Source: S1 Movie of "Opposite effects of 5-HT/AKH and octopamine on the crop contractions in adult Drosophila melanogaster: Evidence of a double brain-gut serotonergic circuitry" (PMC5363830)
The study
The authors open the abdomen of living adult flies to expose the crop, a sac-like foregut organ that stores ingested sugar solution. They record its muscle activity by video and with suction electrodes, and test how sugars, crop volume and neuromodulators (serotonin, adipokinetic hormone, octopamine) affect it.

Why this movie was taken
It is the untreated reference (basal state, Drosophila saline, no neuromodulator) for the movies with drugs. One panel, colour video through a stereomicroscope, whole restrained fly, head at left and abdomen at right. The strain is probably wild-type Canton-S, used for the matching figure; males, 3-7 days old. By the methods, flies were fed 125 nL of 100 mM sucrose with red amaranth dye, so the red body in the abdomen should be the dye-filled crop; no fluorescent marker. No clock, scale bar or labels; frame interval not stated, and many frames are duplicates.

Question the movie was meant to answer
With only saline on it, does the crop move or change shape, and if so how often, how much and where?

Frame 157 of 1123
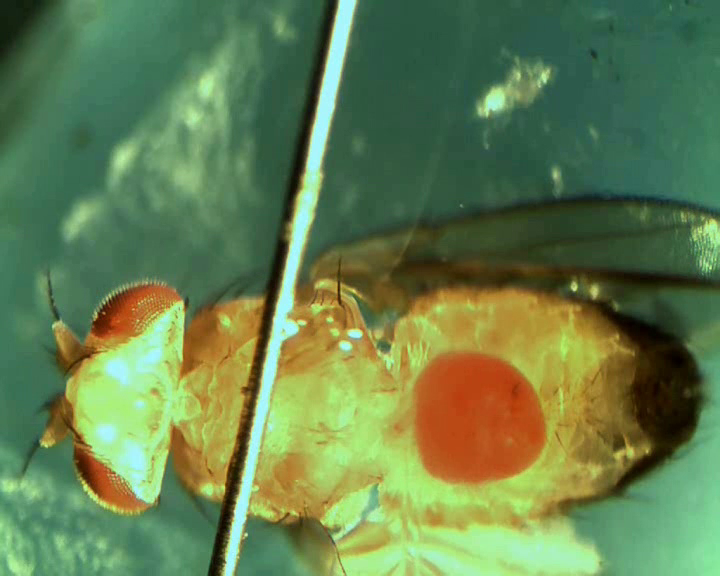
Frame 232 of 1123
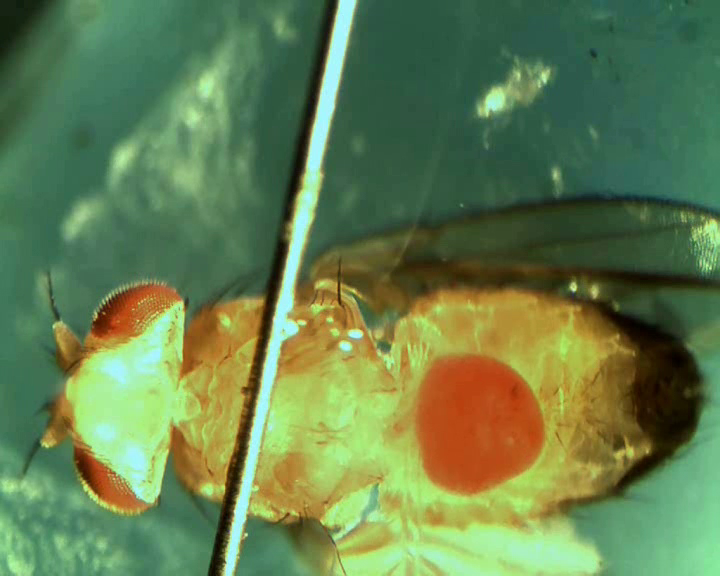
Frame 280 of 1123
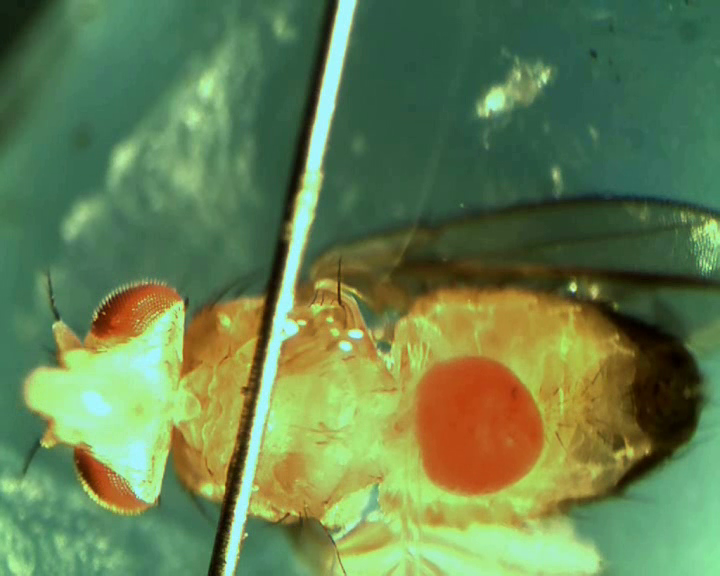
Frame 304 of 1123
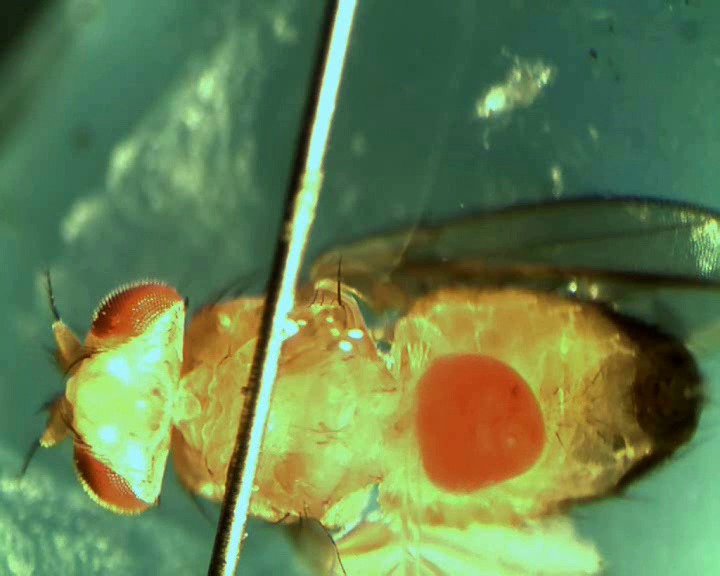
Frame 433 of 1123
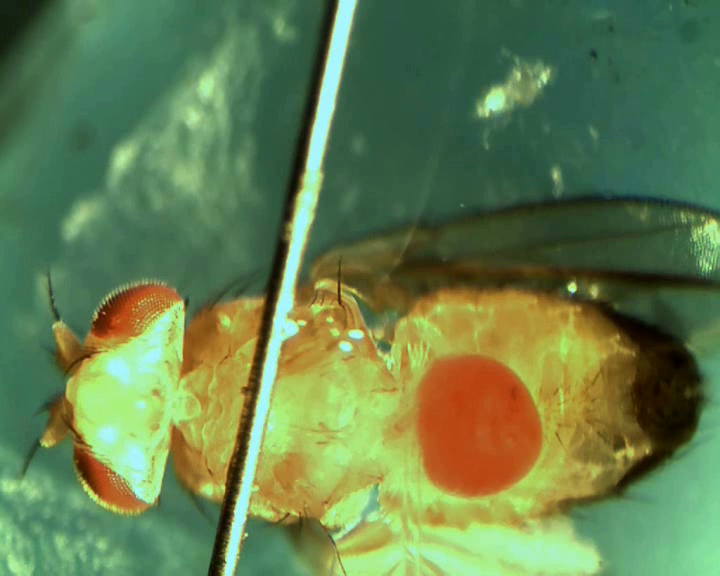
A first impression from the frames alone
The head projection has three lobes that dimple at their tips as it collapses, like a sac being pulled back from inside. At frame 289 the central lobe and both side lobes each show a dark spot or dimple before the tissue withdraws. The same three-lobed outline recurs at 94, 490, 642, 802 and 1026. A passively deflating membrane would be expected to wrinkle irregularly; reproducible pits at lobe apices suggest internal tethers or retractor muscles pulling the membrane in. In flies the ptilinum is everted and withdrawn this way around emergence, and its muscles normally degenerate soon after. Repeated, complete eversion in a fly stated to be 3-7 days old would be unexpected. The fly may be younger than stated, may have retained these muscles, or may be showing another soft structure.

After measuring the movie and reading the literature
The "head sac" is most likely the fly's proboscis
In one dissected fly, a pulsing three-lobed bulge at the front of the head looks like an inflating forehead sac, but the fly is almost certainly lying belly-up and pushing its mouthparts out and in, and the small dark spots on the bulge are usually clearest at full reach rather than during withdrawal.

What cannot be settled comes first: there is no side view, all usable movies appear to show one fly, and withdrawal is sampled too slowly to exclude a brief tug from inside.

The first reader saw a soft sac at the front of the head pushing out in three lobes, each dimpling as it collapsed, and proposed a ptilinum pulled in by muscles that should have degenerated.

The lobes and spots are real. The fly makes 29 extensions, one every 38.6 file frames on average, with similar outlines. Small dark spots appear on central and side lobes at 287-291, 357-359, 641-645 and 1025-1027, though not clearly in every pulse: 15 of 29 pass my contrast thresholds.

The timing is wrong. Frames 287-291 are one repeated image, the fullest extension of that pulse. Across 29 pulses the spot is strongest at the fullest image in 26 (tip), 24 (lower lobe), 25 (midline) and 17 (upper lobe), and after it in only 2, 2, 0 and 1. The upper lobe is unclear: 11 are strongest before, and its fall after the peak is not significant. Contrast also follows sharpness, so disappearance in motion may be blur. Shading or surface marks seen when the organ is briefly still is the simplest inference, but untested.

The organ was probably misread. A ptilinum needs a view from above. The Methods say a ventral piece of abdominal cuticle was removed and the labella were visible, and Fig 1A shows this view. The pale triangle reaches across the whole back of the head, no ocelli or frontal bristles are seen, and bristles edge an opening at the front. That fits the underside of the head with the proboscis emerging; the side lobes may be palps or rostrum flanks. The movement gives no reason to doubt the fly's age.

The behaviour is familiar. Tethered flies extend the proboscis in bouts about 1.5 s apart, near the 1.3-1.8 s estimated here, and proboscis retractors are mapped. Head pulses do not track crop area; the test would have found a 0.35% SD change but not 0.21%. Sideways abdomen movement is borderline.

Apparently the same fly pulses in S3 but barely in S2; S4 has no head. No drug conclusion follows. Figs 1 and 5-8 contain nothing on head movement. Verdict: an ordinary behaviour, seen upside down.

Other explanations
1. Persistent ptilinum, about 3%. FOR: smooth pale lobed bulge near the antennae. AGAINST: needs a dorsal view, contradicted by the ventral dissection and head anatomy.
2. Internal tethers or retractors making the pits, whatever the organ, about 10%. FOR: spots recur at similar places; the proboscis does have retractor muscles. AGAINST: 0-2 of 29 pulses are strongest after the peak. Untested: 200 ms sampling and blur could hide brief pits, so weakened, not excluded.
3. Exposure smear or frame blending alone, about 5% for the compact spots. FOR: broad tan tips at 93, 647, 1031. AGAINST: compact spots occur in sharp images (289, 1025).
4. Passive inflation by crop or abdomen movement, about 4%. AGAINST: crop area does not correlate with head pulses (|r| 0.11, null 95% 0.23). Controls now run: the test finds the head's own signal (0.98 against 0.40) and an injected crop-area change of 0.35% SD (0.38 against 0.24), but misses one of 0.21% or less (0.20 against 0.23). Crop position and abdomen y are also null, without their own control; abdomen x is borderline, 0.22 against 0.19 at a 36-frame lag, about one cycle, so it speaks weakly for this rival.

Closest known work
NEAREST: PMC10881036 (opened at passages): tethered Drosophila make proboscis extensions in regular bouts, one about every 1.5 s, in wake and sleep. Same: restrained fly, repeated extension, similar interval if the file is 25 frames/s. Differs: intact abdomen; sleep or wake unknown here. Left as new: only that it occurs in one opened-abdomen crop preparation, which is an incidental detail.
PMC7316511 (opened at passages): proboscis muscles and motor neurons including rostrum retractors 1, 2D, 2V; palps on the anterior surface near the distal rostrum. No apical dimples in the passages read.
PMC5315463 (opened at passages): rostrum lifting, haustellum extension, labella extension and spreading; sugar-evoked, side view.
PMC6936260, PMC2942807 (not opened, openings only): post-eclosion maturation and bursicon; not relevant to a ventral view. Ptilinum searches gave nothing relevant.

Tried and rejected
Dimple contrast against area and pulse phase: goes with full extension, except the upper lobe, which is unclear. Against sharpness: follows it, so loss of spots in motion may be blur and does not prove the spots vanish physically. Head pulses against crop and abdomen: crop area null down to about 0.35% SD; abdomen x borderline. The dorsal/ptilinum view was accepted at first and overturned by the Methods and the enlarged head. Side-lobe contrast values are contaminated by lobe edges. Not possible here: side view, age check, muscle label, high-speed film.

